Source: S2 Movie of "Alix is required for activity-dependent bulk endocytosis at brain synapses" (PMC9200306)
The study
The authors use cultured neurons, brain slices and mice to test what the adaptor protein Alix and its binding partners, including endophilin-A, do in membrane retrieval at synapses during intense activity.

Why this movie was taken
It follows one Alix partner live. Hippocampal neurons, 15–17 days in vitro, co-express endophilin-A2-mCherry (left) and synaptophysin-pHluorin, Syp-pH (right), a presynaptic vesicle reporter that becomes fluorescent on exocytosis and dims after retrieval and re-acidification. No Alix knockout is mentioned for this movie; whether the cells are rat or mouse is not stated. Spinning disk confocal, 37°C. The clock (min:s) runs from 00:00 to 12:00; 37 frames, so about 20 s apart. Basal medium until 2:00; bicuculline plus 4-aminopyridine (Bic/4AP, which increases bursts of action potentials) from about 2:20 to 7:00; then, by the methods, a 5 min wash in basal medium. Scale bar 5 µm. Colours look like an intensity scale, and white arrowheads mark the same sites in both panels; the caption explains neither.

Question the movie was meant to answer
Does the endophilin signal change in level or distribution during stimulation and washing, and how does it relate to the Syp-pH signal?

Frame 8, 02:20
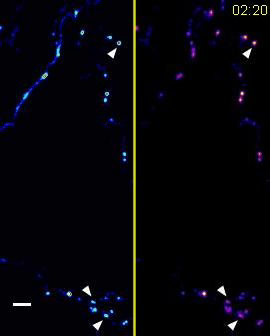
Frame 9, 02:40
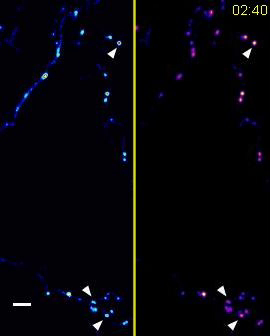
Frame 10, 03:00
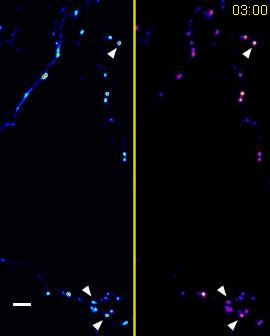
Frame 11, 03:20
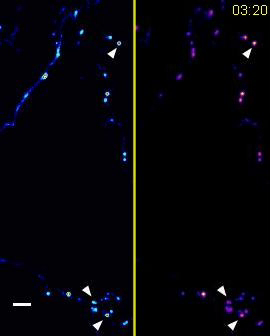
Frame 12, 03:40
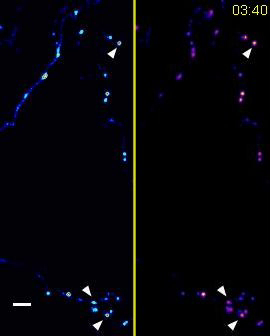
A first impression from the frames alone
Endophilin gain at boutons outlasts the exposed vesicle reporter by almost five minutes. Frames: endophilin steps up with Syp-pH at 02:20, dips only slightly when Syp-pH collapses at 07:20, and stays above rest at most sites until 12:00. If endophilin were held only by surface membrane awaiting retrieval, it should leave with the exposed reporter. Knowledge: endophilin also binds synaptic vesicles and takes part in uncoating. Inference: the extra protein may be held on internal membrane being turned into vesicles, on a re-formed vesicle pool, or in a lasting change of the bouton's scaffold. A slow focus or scale effect remains possible. By my notes the companion Alix movie returns to about its starting level in the wash, so the two partners may leave on different schedules.

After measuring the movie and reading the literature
Endophilin gain may outlast synaptic stimulation
In the single field filmed, 8 of 21 nerve endings that brightened for the membrane-bending protein endophilin during drug-driven activity were still clearly brighter three to five minutes after washing began, although the vesicle-release signal had gone dark within one 20-second frame; a focus or solution-exchange effect is not excluded.

What cannot be settled comes first. One endophilin field exists, without an inert red marker, mock exchange or raw traces. My strictest available control came out against the claim: dividing each bouton by its nearby inter-bouton signal, possible for 14 of 21, leaves no significant wash gain (9 of 14 up at the end, p=0.1).

Endophilin bends membrane and helps retrieve vesicles after release. The reader saw that its bouton gain during Bic/4AP did not leave when the vesicle reporter went dark. In 21 usable boutons it stepped up in one frame (median +13%, 20 of 21 up), lost about two points when Syp-pH collapsed, and was +10% at 10:00-12:00 (17 of 21 up). By a stricter count, 12 of 21 exceed two baseline SD during stimulation and 8 of those 12 still do at the end. So "most boutons" is too wide. The lower marked bouton ends 12% below rest, and one other returns to baseline.

Size is unreliable: colours turn back on themselves at bright boutons and saturating channels lose the wash gain. For a real redistribution, normalising to the field-wide inter-bouton signal keeps the effect (20 of 21), spots do not broaden and background is flat. Against, one bouton defocuses in both channels, medium exchange moves signal in both movies, and gain does not follow Syp-pH. I put slow release at about 45% and focus or exchange at 35-40%.

The persistence is seen; its cause and place are untested. Syp-pH dimming reports retrieval plus re-acidification, so it does not say where endophilin sits. Its residual, 0.1% in one frame, is faster than the paper's 6.5-9.7 s decay predicts. A weak-base effect of 4-AP is an inference without literature support here, and a clipped display could hide a residual.

In the Alix movie the gain is gone by 08:00-09:40, though the published mean shows a brief rebound. Different schedules are possible, not shown.

The paper reports the gain during stimulation and its need for Alix in fixed cells. It does not plot or discuss endophilin in the wash, and calls recruitment "transient"; this field hints otherwise but cannot overturn it. The nearest study opened finds endophilin-A1 dispersing with activity and re-forming afterwards, the opposite sign. What is left as new is a possible washout persistence at 8 of 21 boutons. Raw traces with an inert marker and mock exchange would decide.

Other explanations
1. Slow focus or medium-exchange change (about 35-40%). For: x81,y31 dims in both channels (endophilin to 0.34, Syp-pH to 0.18); S1 boutons dip to 0.72 for one frame at 07:40 and S2 inter-bouton signal jumps from 0.92 to 1.02; local normalisation removes significance in the wash; gain does not follow Syp-pH. Against: one-frame onset with Syp-pH, ten-minute duration, effect kept against the field-wide inter-bouton signal, spots not broader.
2. Display or compression effect as the whole cause (about 10%). For: metric dependence, non-monotonic colours. Against: dim, unsaturated boutons show the clearest gain; baseline stable.
3. Bouton volume change (about 5-10%). Needs an inert marker; not testable.
4. Separate doubt about the premise (about 30% that it matters): part of the Syp-pH square wave may be chemical. Published decay tau is 6.5-9.7 s (Fig 3); 9.7 s would leave about 13% after 20 s, against 0.1% seen. 4-AP at 5 mM is a weak base that could alkalinise vesicles or medium: inference, stimulus pH not found, and no paper supporting it turned up in two searches. Against: the right panel is clipped (95% of pixels at floor) and could hide a residual, and S1 Syp-pH declines during the drug, so it is not purely a square chemical signal.

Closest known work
Nearest opened: PMC10209458. Live EndoA1-EGFP in hippocampal boutons at 10 Hz, 600 AP: endophilin DISPERSES during activity and re-forms afterwards with synapsin-like kinetics; after high K+ it recovers by 10 min. Same: activity shifts bouton endophilin and it changes again after activity. Differs: opposite sign, A1 not A2, different stimulus. Left as new: only the possible persistence of an A2 gain after Bic/4AP washout, in 8/21 boutons of one field.
PMC9200306 (source, opened): gain during stimulation and Alix need already reported; persistence not reported, "transient" implied.
PMC13275065 (opened): acute stimulation did not raise EndoA at fly NMJ periactive zones, nor dynamin-1 or amphiphysin at mouse synapses; this goes against general activity-driven recruitment.
PMC6010539 (abstract only): endophilin acts on synaptic endosomes in worm.
PMC12321584 (abstract only): intersectin-endophilin condensates hold vesicles at hippocampal synapses.
Five searches of the open subset found no washout persistence; that is limited coverage.

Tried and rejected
Local inter-bouton normalisation: went against the wash claim (14 boutons, not significant). Field-wide normalisation: supports it. Blue or max-channel integration: wash gain mostly lost; these saturate. Area above threshold with holes filled: same direction, 1.1-1.2, noisier. Bleaching as cause: would lower late signal. Spot broadening by defocus: not seen. Dose relation with Syp-pH: negative, confounded by saturation. Whole-panel intensity: not informative about boutons. Colour-table inversion not attempted because of chroma subsampling.

